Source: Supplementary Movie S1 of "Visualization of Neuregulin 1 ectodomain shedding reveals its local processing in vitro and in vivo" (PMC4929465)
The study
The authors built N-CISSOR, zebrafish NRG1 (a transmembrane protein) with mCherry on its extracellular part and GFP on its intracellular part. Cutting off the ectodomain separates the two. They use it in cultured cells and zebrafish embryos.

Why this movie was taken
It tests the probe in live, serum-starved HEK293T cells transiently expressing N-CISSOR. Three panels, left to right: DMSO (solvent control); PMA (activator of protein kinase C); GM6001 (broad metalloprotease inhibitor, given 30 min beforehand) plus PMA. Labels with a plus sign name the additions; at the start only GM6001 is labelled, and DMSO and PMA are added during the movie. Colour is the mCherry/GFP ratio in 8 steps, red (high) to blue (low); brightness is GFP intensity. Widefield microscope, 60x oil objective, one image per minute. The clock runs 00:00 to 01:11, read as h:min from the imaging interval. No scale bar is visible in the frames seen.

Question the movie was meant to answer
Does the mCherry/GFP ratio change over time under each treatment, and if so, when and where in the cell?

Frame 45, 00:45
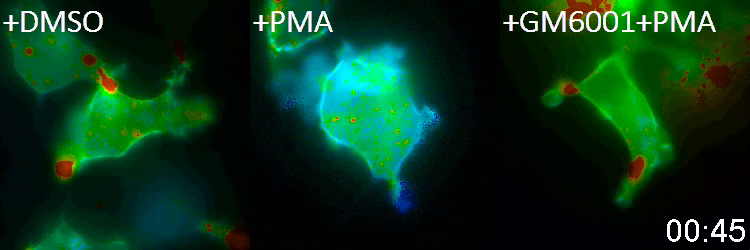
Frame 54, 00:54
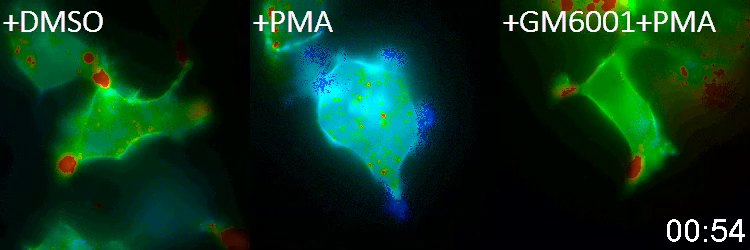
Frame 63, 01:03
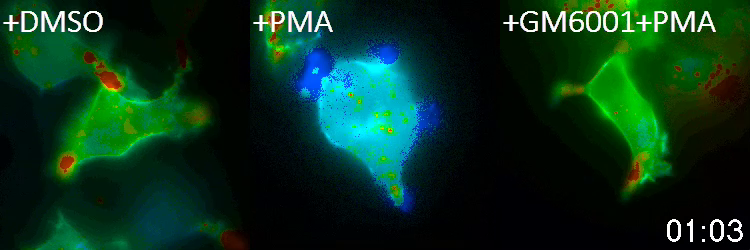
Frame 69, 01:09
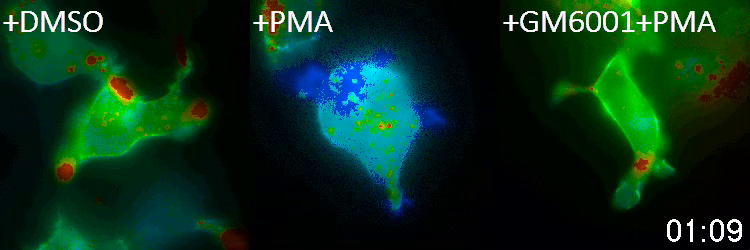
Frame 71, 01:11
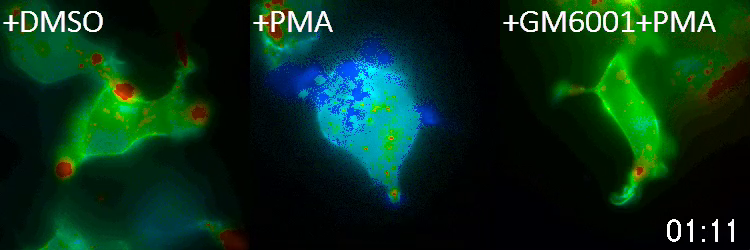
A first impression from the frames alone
Lobes fill evenly with mCherry-poor GFP as the body rim loses contrast: possible release of a soluble GFP intracellular domain. Frames: the upper lobes change from faint speckle (00:54) to smooth, evenly filled rounded bodies at the lowest step (01:01-01:05), without a bright rim. Over the same period the bright GFP line round the body becomes fainter relative to the interior. Established: after ectodomain shedding, NRG1 stubs can be cut by gamma-secretase, freeing the intracellular domain. Inference: soluble GFP without mCherry would fill blebs as a volume and weaken the rim, giving the lowest ratio where internal membranes are excluded. Endocytosis of stubs, stacked ruffles or a focus shift could look similar.

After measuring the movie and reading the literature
Cell-edge GFP line fades after NRG1 cutting
In one PMA-treated cell (and weakly in a second) the bright GFP line at the cell edge merges into an evenly lit body, while the single inhibitor-treated and single uncuttable-probe cells end with the line; this would fit the leftover GFP tail leaving the surface after cutting, but whether it becomes soluble was not tested.

What the claim needs and could not get: a gamma-secretase inhibitor, optical sections and a cytosol or membrane marker. The cause is therefore untested. NRG1 is cut twice: a surface protease removes the ectodomain, then gamma-secretase can free the tail. The reader suggested that the late PMA cell shows the second step.

Seen: the edge loss is real in one of two measured wild-type PMA cells and weak in the other. In the S1 cell, rim GFP at the lower-left edge went from 1.39 to 0.87 times the interior, and clear-rim points on the outline from 41% to 0%. Edge steepness showed no sustained fall and total GFP did not drop. But it begins at about frame 21-27, well before frame 55, and comes more from a brighter interior than from a fading rim.

Controls, one cell each: GM6001 plus PMA (1.23 to 1.41), cleavage-site mutant plus PMA (1.33 to 1.69) and DMSO end with a rim at hand-placed edges. Against this, another GM6001 profile fell from 1.19 to 0.90, and whole-outline values in GM6001 and DMSO also declined, though not to zero. The second wild-type cell went from 1.10 to 0.86 on one edge, had no rim to lose on the other, lost GFP overall, and a neighbouring boundary kept a bright line. So a need for cutting is suggested, not shown.

The lobes are weaker evidence. They were hazy and outline-free before turning blue; their smoothness is a ratio crossing the bottom of eight colour steps, with 10-25% of pixels saturated. They spread and dim by frame 69, and other lobes still show folds. Out-of-focus ruffles explain them without soluble GFP.

Inferred: the stub may leave the edge. Diffuse interior gain without new GFP dots leans towards gamma-secretase rather than acidic vesicles, where GFP is said to be quenched. But no nuclear filling was resolved, the blot as displayed does not separate stub from tail, and ruffles stacked over the body brighten part of the interior.

The paper prints the rimless cell at 60 min (Fig 2b) and expects a gamma-secretase step, but does not measure the rim. NRG1 as a gamma-secretase substrate is known. What is left as new is a small, untested live observation in this probe, checkable in the authors' raw GFP. Supplementary Figs S1-S2 were read as legends only.

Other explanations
1. Soluble tail after gamma-secretase: for - diffuse interior gain without new GFP dots, total GFP kept in the S1 cell, NRG1 is a known substrate. Against - no nuclear filling resolved, folds still visible in lobes, rim brightness itself falls little until the last frames, one cleaved GFP band at 20 min that cannot tell stub from tail as displayed. About 35%.
2. Uptake of stubs by endocytosis or macropinocytosis: for - PMA drives macropinocytosis in other cells (abstracts), authors infer probe endocytosis. Against - GFP said to be quenched in acidic compartments, yet total GFP does not fall and no GFP dots appear. About 25%.
3. Cell shape, or ruffles stacked over the body: for - a bright patch wanders over the body at frames 42-66, left-arc change is mostly interior gain. Against - rim is lost at the lower edge too; GM6001 and mutant cells ruffle but keep a rim. About 40% for rim loss; main cause of the lobes.
4. Focus drift: unlikely, though the lobes themselves are out of focus.
5. Bleaching or saturation: bleaching not seen in the S1 PMA cell; saturation compresses lobe contrast. In S3 WT GFP falls (interior 83 -> 34, right edge), so bleaching, loss or degradation may contribute.

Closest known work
Nearest opened: PMC4929465, same cells; reports ratio loss, low-ratio ruffles and an expected gamma-secretase step; what is left is the unmeasured GFP rim loss, its timing and its absence in the control cells. PMC7118043 (passages opened): NRG1 and NRG2 stubs accumulate with gamma-secretase inhibitors by blot; no live imaging in the passages read. PMC4073283 (passages opened): NRG1 intracellular domain released by gamma-secretase and acting in the nucleus of neurons (cites Bao et al. 2003, not read). Abstracts only: PMC3414754 and PMC3579940 (HB-EGF tail moves to the nucleus after shedding), PMC10615368 and PMC3978357 (PMA and macropinocytosis).

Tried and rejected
Measurements that went against the reading: (a) GM6001 concave left edge fell 1.19 -> 0.90 (slanted narrow cell, background not subtracted), against 1.23 -> 1.41 at the top-left edge. (b) Whole-outline median fell in GM6001 (0.996 -> 0.895) and fraction >1.15 went 0.14 -> 0.11; in DMSO the fraction fell 0.32 -> 0.14; neighbours, clumps and unstable segmentation confound these. (c) S3 WT outline had almost no clear rim at any time (0.01-0.02), and its right edge barely changed. (d) DMSO bottom edge dipped to 0.90 at frames 14-27 then recovered. (e) S2 lower-left edge had no rim at the start (1.02) and ended at 0.85. (f) A WT boundary in S3 keeps a bright line. (g) Absolute rim GFP changes little until the last frames. (h) No nuclear filling resolved. Mutant profile is noisy early (sd 0.5-0.7). Control edges were hand-placed after seeing the images.

